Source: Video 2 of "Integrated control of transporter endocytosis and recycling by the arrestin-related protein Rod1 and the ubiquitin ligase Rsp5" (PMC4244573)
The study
The authors use live imaging in a microfluidics chamber to follow nutrient transporters in budding yeast (Saccharomyces cerevisiae) when the carbon source changes, and test the part played by Rod1, an arrestin-related adaptor protein that works with the ubiquitin ligase Rsp5.

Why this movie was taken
It compares the monocarboxylate transporter Jen1 in cells with and without Rod1. Left panel: wild type (WT). Right panel: rod1Δ, lacking Rod1. Both express Jen1-GFP, shown in greyscale (brighter means more Jen1-GFP); there is no second marker for any compartment. Cells were grown in lactate, then glucose was flowed in; glucose also represses JEN1 expression. The printed label changes from LAC (lactate) to +GLC (glucose added), with a clock running from 00:00 to 45:00 (min:s). There are 91 frames, so about 30 s apart if evenly spaced. Spinning-disk confocal, 100× objective, images denoised. No scale bar is visible in the frames supplied.

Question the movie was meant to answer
Where is Jen1-GFP in the cell over time after glucose is added, and does this differ between WT and rod1Δ cells?

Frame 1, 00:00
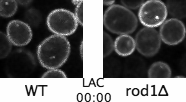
Jen1 is a proton-coupled symporter that lets yeast import lactate and pyruvate, so it is useful only while it sits in the plasma membrane. From other work, glucose relieves inhibitory phosphorylation of Rod1, which depends on the kinase Snf1. Rod1 then helps Rsp5 ubiquitylate Jen1, marking it for endocytosis and delivery through endosomes to the vacuole for degradation. Glucose also shuts off JEN1 transcription, so the pool present at the switch should receive little new supply. The experiment asks which part of this route fails without Rod1.

Here both strains are still on lactate, and most Jen1 is at the cell surface: Jen1-GFP outlines wild-type and rod1Δ cells, with dim interiors. Rod1 is therefore not needed to get Jen1 to the plasma membrane. The wild-type outline is slightly grainy, perhaps reflecting uneven distribution in the membrane. A few cells of both strains also hold internal spots, including a bright one in a rod1Δ cell; without a compartment marker these could be Golgi-derived carriers on their way out or endosomes with basal turnover. Jen1 level varies widely between neighbours, probably through differences in expression and partly focal plane, so each cell is best compared with itself after glucose arrives.

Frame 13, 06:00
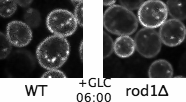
Jen1 has begun to collect inside cells of both strains, which probably marks the start of glucose-triggered endocytosis. Little changes for about four minutes after the start; then Jen1 spots multiply between 04:00 and 06:00. The delay probably combines glucose arrival and signalling with the time internalised Jen1 needs to gather in compartments bright enough to see. The two large wild-type cells gain spots most strongly, while the outlines of all three main wild-type cells lose about a quarter of their brightness in two minutes, including the smaller one that has few spots yet, consistent with Jen1 leaving the surface before it collects visibly. The spots are probably endosomes or trans-Golgi compartments; newly made Jen1 diverted inside could also contribute.

Several rod1Δ cells gain spots at the same time, generally fewer and fainter, and their outlines stay continuous but dim by 10–20%. Some entry therefore seems possible without Rod1; in other work the adaptor Bul1 acts redundantly with it in glucose-induced Jen1 endocytosis (PMC6387238), so Rod1 may also matter later. Jen1 still shows no obvious filling of vacuoles in either strain.

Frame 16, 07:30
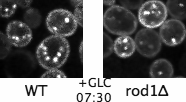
Jen1 is now concentrating into larger, brighter compartments, as expected if small endocytic carriers fuse and deliver cargo to larger endosomes; in the large lower wild-type cell the number of bright bodies hardly changes while the area they cover about doubles. Here the compartments line up around a dark round region, probably the vacuole, whose interior still lacks Jen1-GFP. They would then be late endosomes close to the vacuole, but without a marker the nucleus or trans-Golgi remains possible. The smaller wild-type neighbour, which lagged at 06:00, catches up with several bright spots. Wild-type outlines keep fading, consistent with continued loss of surface Jen1.

Jen1 also gathers strongly in some rod1Δ cells: the brightest cell, the small cell and the right-hand cell now hold spots nearly as bright as wild type, so the contrast I drew at 06:00 was partly a matter of timing. The large dim and central rod1Δ cells still have only faint ones. This strengthens the case for Rod1-independent entry, although rod1Δ outlines remain clearer. Spots change position and brightness between 30-second frames, so individual fusions cannot be followed. The strains may diverge later, at sorting to the vacuole or return to the surface.

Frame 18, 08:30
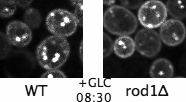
Jen1 is being concentrated further into a few large compartments in wild type, the pattern expected as endosomes gather cargo and mature. In the large lower cell, two separate compartments come to lie against each other by 08:00 and are still joined and brighter at 08:30; two frames of contact cannot tell fusion or lasting clustering from a passing encounter. The upper wild-type cell also has a bright adjoining pair, and the smaller cell's scattered spots reduce to one dominant compartment with a weaker neighbour. These would fit multivesicular endosomes next to the vacuole, but the dark region beside them still has no Jen1-GFP, so delivery to the lumen is not yet visible. Wild-type outlines are dim and grainy.

In rod1Δ cells Jen1 compartments rearrange without a clear net gain: those in the brightest cell now lie nearer the edge, and the right-hand cell's spot dims, which movement out of focus could explain. Their outlines remain continuous. Rod1 may therefore help Jen1 build up in late compartments, but one minute is too short to be sure.

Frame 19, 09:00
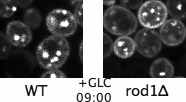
Jen1-bearing compartments in wild type are meeting and separating rather than simply merging into ever fewer bodies; in other work yeast prevacuolar endosomes are long-lived and undergo both fission and fusion (PMC7338053). In the large lower cell, the row of three beside the dark region gives way to one large compartment, consistent with clustering or fusion. On the other side, the joined pair is now one separate compartment plus a touching smaller pair, so that contact was probably not a completed fusion. The upper cell's pair does look joined, and a grainy, diffuse patch brightens near its edge; this could be small carriers, obliquely sectioned membrane or an early vacuolar signal. The dark regions beside the bright compartments still lack Jen1-GFP.

In rod1Δ, the brightest cell shows more internal Jen1 spots, and the large dim cell has a clearer one, while outlines stay continuous. This weakens my suggestion that Rod1 is needed for build-up at this stage, though movement through focus could contribute in both strains.

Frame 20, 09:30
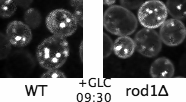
Jen1-bearing compartments in wild type keep exchanging partners, as expected of mobile endosomes that touch, sometimes fuse, and cluster near the vacuole. In the large lower cell, the touching small pair gives way to one larger compartment, compatible with fusion or tight overlap. On the opposite side of the dark region, the single compartment becomes a bar, probably two bodies in contact. Fainter Jen1 spots also brighten near this cell's edge, perhaps newer endosomes or ones moving into focus.

In the upper cell, a compact compartment and a separate one replace the joined body I described at 09:00, so that contact may not have been fusion either. Its grainy signal is now more even and reaches the cell edge while the dark round region stays empty, which makes an early vacuolar signal less likely than small carriers or obliquely sectioned membrane.

In rod1Δ, the central cell, almost free of clear spots until now, gains several, so Jen1 entry is beginning to show even in this late, weakly expressing cell. Elsewhere spots rearrange without clear net gain, and outlines remain continuous. Surface retention is still the steadier difference between strains.

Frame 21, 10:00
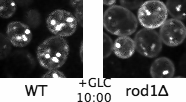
Wild-type cells now hold Jen1 in several strong compartments each, as expected if internalised transporter is accumulating in endosomes faster than it leaves them. The upper cell goes from two bright bodies to three, one of them elongated, and the smaller cell gains a bright compartment near its edge beside a reshaped cluster. The upper cell's grainy signal thins and its dark regions shift at the same time, so organelle movement or a changed focal plane probably explains part of this gain; 30 seconds is short for that much new delivery. In the large lower cell, the bar leaves one compact body with a dim patch beside it, supporting my reading of two bodies in contact, while the other pair stays close together. No vacuole-like region has clearly filled with Jen1-GFP.

In rod1Δ, the central cell's new compartments brighten further, one of them elongated, whereas the small cell shows one bright compartment instead of two and the lowest cell's becomes more compact. Internal Jen1 is thus still rising in the slower cells without Rod1, without a uniform gain across the strain. Jen1 still outlines these cells continuously, so substantial transporter remains at their surface.

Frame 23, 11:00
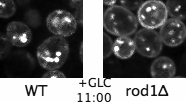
Jen1-bearing endosomes in wild type are gathering into tighter clusters, probably beside the vacuole. In the smaller cell, a chain of compartments at 10:30 draws into one compact mass by 11:00, leaving a small body apart. In the large lower cell, three separate bodies give way to a joined row with a tapering tail toward the cell edge, perhaps a tubule or small carriers arriving in line. Earlier contacts came apart, so fusion cannot be assumed. The upper cell loses most of its bright bodies within 30 seconds, leaving a diffuse patch where the largest had been; movement out of focus explains this better than sudden vacuolar delivery. Wild-type outlines have fallen below half of their brightness on lactate and are now close to, or below, that of the interior, consistent with a strongly depleted surface pool.

In rod1Δ, Jen1 now gains ground internally: the small cell goes from one bright compartment to about three, and the brightest and right-hand cells show more distinct spots, though the lowest cell's dims. Continued internalisation without Rod1 looks likely, yet clear outlines show that much Jen1 remains at, or returns to, the surface.

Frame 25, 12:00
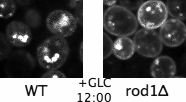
Wild-type endosomes are crowding together, probably against the vacuole surface. In the large lower cell, the row and the separate body next to it join by 11:30 into an arc following the rim of the dark round region, and the arc is still there at 12:00. Its members are still distinguishable, so this is docking or clustering rather than completed fusion, and 30 seconds is too short to call it stable. The smaller cell's compact mass opens back into a chain, so the tightening I described at 11:00 was also not fusion. In the upper cell, bright signal gathers into a broad, grainy patch between dark regions. These stay empty, so a crowd of endosomes, partly out of focus, fits better than delivery to the vacuole lumen.

In rod1Δ, the internal gain I noted at 11:00 does not last: the central cell loses its bright spot, and the small and right-hand cells go back to one dominant compartment. Outlines stay continuous. Jen1 may pass through endosomes without staying there, perhaps by recycling, though focus could also explain these losses.

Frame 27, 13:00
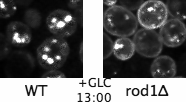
Wild-type Jen1 remains in discrete, mobile endosomes rather than spreading into the vacuole. In the upper cell, the broad patch stretches into a band at 12:30 and resolves into three large, compact compartments by 13:00. This supports my reading of crowded, partly out-of-focus endosomes, since transporter released into a vacuole lumen would not be expected to regather this way. In the large lower cell the arc has already split by 12:30; by 13:00 two bodies touch, a third stands apart, and two weaker ones lie further round the dark region. The endosomes probably stay near the vacuole while shifting along it. The dark region still lacks Jen1-GFP.

In rod1Δ, the right-hand cell regains several spots and the large dim cell gains one on its opposite side, whereas the central cell's spots stay faint. Jen1 evidently still reaches internal compartments without Rod1, but these stay mostly smaller than in wild type, and continuous outlines show a lasting surface pool.

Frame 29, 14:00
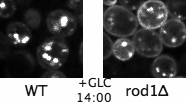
Wild-type endosomes are still gathering Jen1 around the dark, probably vacuolar, region without releasing it inside. In the large lower cell, a touching pair stays together through the minute while the body beside it brightens. Across the dark region, a diffuse patch sharpens into a small compartment, which could be carriers coalescing or an endosome coming into focus. In the upper cell, three bodies blur into two patches at 13:30, then give way to one large oval compartment and a dim patch. This could be fusion, but overlap or focus is just as likely, since the smaller cell's cluster meanwhile splits into two groups.

In rod1Δ, Jen1 becomes more compact internally: the small cell's mass is replaced by two separate bodies, the right-hand cell's cluster by one main compartment plus weaker ones near the edge, and the lowest cell's spots brighten. Rod1 is evidently not essential for concentrating Jen1 in compartments. Outlines persist, so incomplete clearance from the surface remains the steadier defect, whether from slower entry or recycling.

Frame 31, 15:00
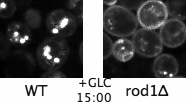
Wild-type endosomes are keeping their concentrated Jen1 while rearranging beside the probable vacuole. In the large lower cell, a touching pair and a third body persist throughout. The compartment above them fades to a grainy patch at 14:30, and by 15:00 bright signal there joins the pair in an arc. The small compartment across the dark region fades, so focus or transport toward the arc could both contribute. In the upper cell, the dim patch gives way to a compact second compartment, so the single large body at 14:00 was not a completed merger of all its endosomes. The dark region still lacks Jen1-GFP.

Without Rod1, Jen1 compartments look less durable: the brightest and right-hand cells lose their strong spots, and the small cell's signal breaks into grainy patches. The lowest cell keeps two bright bodies, however, and the central cell regains several spots. Outlines remain continuous. Rod1 may therefore help hold Jen1 in endosomes, with recycling to the surface otherwise. A single focus shift fits poorly with gains in one cell and losses in its neighbours, though individual organelles could still have left the plane.

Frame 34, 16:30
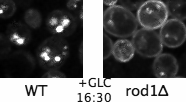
Wild-type endosomes keep most of the visible Jen1 in a few strong compartments, with almost none left at the surface. In the large lower cell, a compact body and its neighbouring cluster last the whole interval, although the cluster's upper part fades. In the upper cell, bodies join into a chain by 15:30 and then partly separate, while a grainy patch strengthens into a third, softer compartment, either through carriers coalescing or an endosome entering focus. The dark, probably vacuolar, region still lacks Jen1-GFP.

Without Rod1, Jen1 compartments come and go more readily. The small cell regains a bright central mass by 15:30 but loses it by 16:30, just as the right-hand cell gains two spots. The brightest cell also regains internal spots, so the joint loss I noted at 15:00 was temporary. These opposite changes argue against a single focus shift, though individual organelles may leave the plane. Persistent outlines fit continued cycling to the surface, but slow or incomplete entry would also explain them.

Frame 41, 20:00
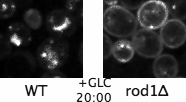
Wild-type Jen1 now seems to be pressed against the probable vacuole, as expected for late endosomes approaching delivery. In the upper cell, separate bodies draw into a bar by 17:30, which then curves into a crescent along the rim of the dark round region and lasts to 20:00, unlike earlier, briefer contacts. Densely packed endosomes fit; so would cargo passed into a curved vacuole lobe, since in other work prevacuolar endosomes hand cargo to the vacuole through repeated brief fusions (PMC7338053). The round region itself stays empty. In the large lower cell, strong bodies weaken after 18:00 as a grainy patch spreads between them. This could be dispersal into smaller carriers, a tilted view of a cluster or the first vacuolar delivery. The smaller cell's cluster compacts.

Without Rod1, internal Jen1 tends to decline: the right-hand and lowest cells lose most of their spots, and those in the brightest cell's interior become small and faint. The small cell is the exception, losing a bright bar by 18:00 but regaining spots. Outlines stay sharp, so whole-cell defocus is unlikely, but none of them clearly brightens as the spots fade. Transient endosomal passage and recycling remain possible; degradation of the internal pool would look similar.

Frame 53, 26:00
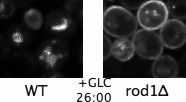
Wild-type Jen1 is shifting from compact endosomes into broader, more even compartments, which could be the first vacuolar delivery. In the large lower cell, the strong body at one end of the grainy patch disappears between 23:30 and 24:00, just as a separate compact body shows on the opposite side; this one is dimmer and joined to the patch by 25:30, and part of the patch becomes smoother. The smaller cell's dense cluster gradually becomes a rounder, dimmer and more uniform body by 26:00. Vacuolar lumen would look like this, but tightly packed small endosomes or a focus change remain possible. The upper cell keeps its crescent, which may be a vacuole lobe rather than docked endosomes; the neighbouring dark region, still empty, may therefore not be the vacuole I assumed, and could be the nucleus.

Without Rod1, Jen1 still visits internal compartments briefly: the lowest cell regains spots at 21:00 and loses them, the right-hand cell brightens around 24:00 then fades, and the small cell's three strong bodies disperse by 26:00. The outlines of the brightest, large and central cells become about 10% brighter, as return to the surface would predict, but they do so together, so a small focus change could also account for it. The small cell's outline no longer stands out from its interior.

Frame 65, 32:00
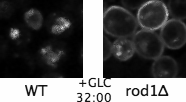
Wild-type Jen1 is probably moving into the vacuole, as the remaining compact endosomes give way to broad, lobed bodies. In the upper cell, the crescent thickens within a minute as Jen1-GFP appears in its concave side, and by 32:00 it is a wide, two-lobed body. Lumenal delivery would fit, since GFP resists vacuolar proteases (PMC5940143), but a crescent turning face-on would look similar. In the large lower cell, two compact bodies brighten at 28:00 beside the grainy patch, then fade by 30:00 while the patch persists, consistent with late endosomes emptying into it or leaving focus. The smaller cell's body becomes compact and bright again, so the even, dimming vacuole I suggested at 26:00 is doubtful there.

Without Rod1, Jen1 still passes through short-lived compartments: the brightest cell loses its spots by 30:00, the right-hand cell's peak around 29:00–31:00, and the small cell's fade and return. The brightest, large, central and right-hand cells keep clear outlines, with no wild-type-like clearance. The small and lowest cells differ: their outlines are down to less than half of their early brightness, so retention at the surface is not uniform in this strain, although movement of these two cells through the focal plane could contribute.

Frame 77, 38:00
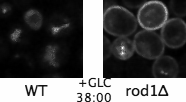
Wild-type Jen1 is probably reaching the vacuole in the large lower cell, where the last bright bodies fade by about 34:00 into one broad, dimmer patch that narrows after 36:00. Late endosomes emptying into a lobed vacuole would look like this, with GFP persisting after Jen1 is degraded; dispersed or out-of-focus endosomes remain possible. The upper cell's two-lobed body thins to a band by 34:00, then to a compact body with a slender tail by 38:00. That weakens my suggestion at 32:00 that its broadening meant lumenal filling: a flattened compartment turning, or a vacuole being reshaped, fits as well. The smaller cell keeps one mass, slightly dimmer and longer.

Without Rod1, Jen1 remains at the surface of most cells while internal spots come and go. The right-hand cell loses its spots early, the brightest cell shows one briefly around 36:00, and the lowest regains a pair. The small cell keeps strong spots throughout while its outline stays weak, so internal Jen1 is not always short-lived in this strain.

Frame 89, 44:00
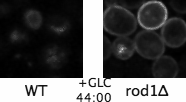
Wild-type cells are losing their remaining concentrated Jen1-GFP, probably as it is degraded after late endosomes empty, or as they disperse: each main cell loses about a third of its remaining signal in six minutes. The large lower cell's patch spreads and dims, and the smaller cell's mass fades unevenly. The upper cell's tailed body shortens into a shallow crescent by 43:00, then weakens. Delivery to vacuoles would dilute the tag and partly quench it in acid, but no lumen fills clearly. Protease-resistant GFP should also build up there, so the filling I favoured at 38:00 remains unproven. Bleaching is probably a minor cause, because the brightest rod1Δ outline dims by less than 10% over the same time if both panels were imaged alike; focus drift could add to the loss.

Without Rod1, Jen1 still outlines the brightest, large, central and right-hand cells with little change, so a large surface pool survives more than 40 minutes of glucose there. The small and lowest cells have only faint outlines. Internal Jen1 remains changeable: the small cell's strong compartments gather together, fade almost completely at 42:00 and return by 44:00, and the lowest cell's spots flicker and disappear. Rod1 is thus needed for efficient surface clearance, but slow entry and recycling cannot be separated here.

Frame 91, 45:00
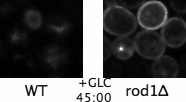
Wild-type cells end the movie with little Jen1 in bright endosomes and no clear surface pool. The large lower cell's patch fades to a faint haze by 44:30, and the upper cell's crescent becomes a thin, dim band. This fits late endosomes emptying or dispersing and Jen1 being degraded, but vacuolar delivery remains unproven. The small oval body between the smaller and upper cells is a separate cell or bud rather than a filled vacuole: it has been there since 00:00, outside the other cells, with a diffuse signal and no Jen1-like outline. It keeps its glow while the Jen1-GFP around it fades.

Without Rod1, Jen1 still clearly outlines the brightest, large, central and right-hand cells, but only faintly the small and lowest ones. The small cell's scattered cluster gives way to one intense compartment by 44:30 that persists at 45:00, through clustering, fusion or rotation into focus, while the brightest cell's internal spot fades. Jen1 can therefore reach and concentrate in compartments without Rod1, but after 45 minutes of glucose most of these cells have not cleared their surface. Rod1 is needed for efficient clearance, whether by promoting entry, preventing recycling, or both.

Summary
Jen1 imports lactate, and known work links glucose to Rod1-Rsp5 ubiquitylation that sends it toward vacuolar degradation. On lactate (00:00), Jen1-GFP outlines both strains. After glucose, internal spots multiply between 04:00 and 06:00 in wild type and in some rod1Δ cells; other rod1Δ cells follow only at about 07:30–09:30. Entry without Rod1 therefore occurs, but is slower or weaker in several cells. In other work the adaptor Bul1 shares this task with Rod1 (PMC6387238).

Wild-type outlines fall below half of their starting brightness by 11:00 and to about a quarter by 13:00, as Jen1 concentrates in mobile compartments, probably endosomes or trans-Golgi. These form crescents and broader masses by 20:00–26:00 and are mostly faint by 45:00, when each main cell has under a quarter of its early signal, consistent with degradation. Lumenal delivery is not demonstrated.

In rod1Δ, spots appear, vary and mostly decline. Four cells (brightest, large, central and right-hand) keep clear outlines, at half to two-thirds of their early brightness. The small and lowest cells are exceptions, down to about a third; the small one retains a bright compartment at 45:00.

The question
Jen1-GFP moves from the surface to internal compartments in wild type and then largely fades (00:00, 09:30, 13:00, 26:00, 45:00). In rod1Δ it also appears internally (09:30, 13:00), but most cells later have clear outlines and few spots (26:00, 45:00). The movie answers the location question clearly for surface versus interior. It answers only partly for the route: compartments are unmarked, vacuolar filling is unproven, and few cells are shown. The rod1Δ outlines look clearer after 20:00 mainly because the interiors dim; the outlines themselves brighten only slightly. Transient spots are therefore compatible with internalisation followed by return to the surface, as impaired sorting to the vacuole without Rod1 would suggest (PMC6387238), but slow entry, degradation of the internal pool and focus are not excluded.

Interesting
1. In the brightest, large and central rod1Δ cells the outline dims while spots are abundant, then gains about 10% between 20:00 and 26:00 as spots decline. This could mean some Jen1 returns to the surface and Rod1 also acts after entry. Confidence is low to moderate, because the rise is small, simultaneous and followed by slow dimming, so focus could produce it. Pulse-labelling surface Jen1, blocking recycling and measuring rim and internal signal in whole-cell stacks would test it.

2. The small rod1Δ cell loses most of its outline and keeps internal Jen1, and the lowest cell's outline also fades. Another adaptor, such as Bul1, might support sorting there, or age or initial Jen1 load might differ. Confidence is low, with two cells that may have moved in focus. Quantifying many cells by size and starting signal, then deleting other adaptors alongside Rod1, would test it.

3. Broad wild-type masses and crescents dim without an obvious filled lumen. They may nevertheless be vacuole lobes: in a companion wild-type recording, Jen1-GFP overlaps Sec7 and Vps17 compartments most at about 8–14 min, whereas late crescents and masses lie largely beside them. The dark round region they border could then be the nucleus. Bleaching alone cannot explain the loss if the panels were imaged alike, because rod1Δ cells keep about 60% of their signal. Confidence is moderate for the vacuole and low for how the GFP disappears, since it usually resists vacuolar proteases (PMC5940143). A vacuole membrane dye, a pH-resistant tag, a *pep4* mutant and blots for free GFP would distinguish dispersal, quenching and degradation. The evenly dim oval body is already visible at 00:00, so it is probably a separate cell rather than a newly filled vacuole.

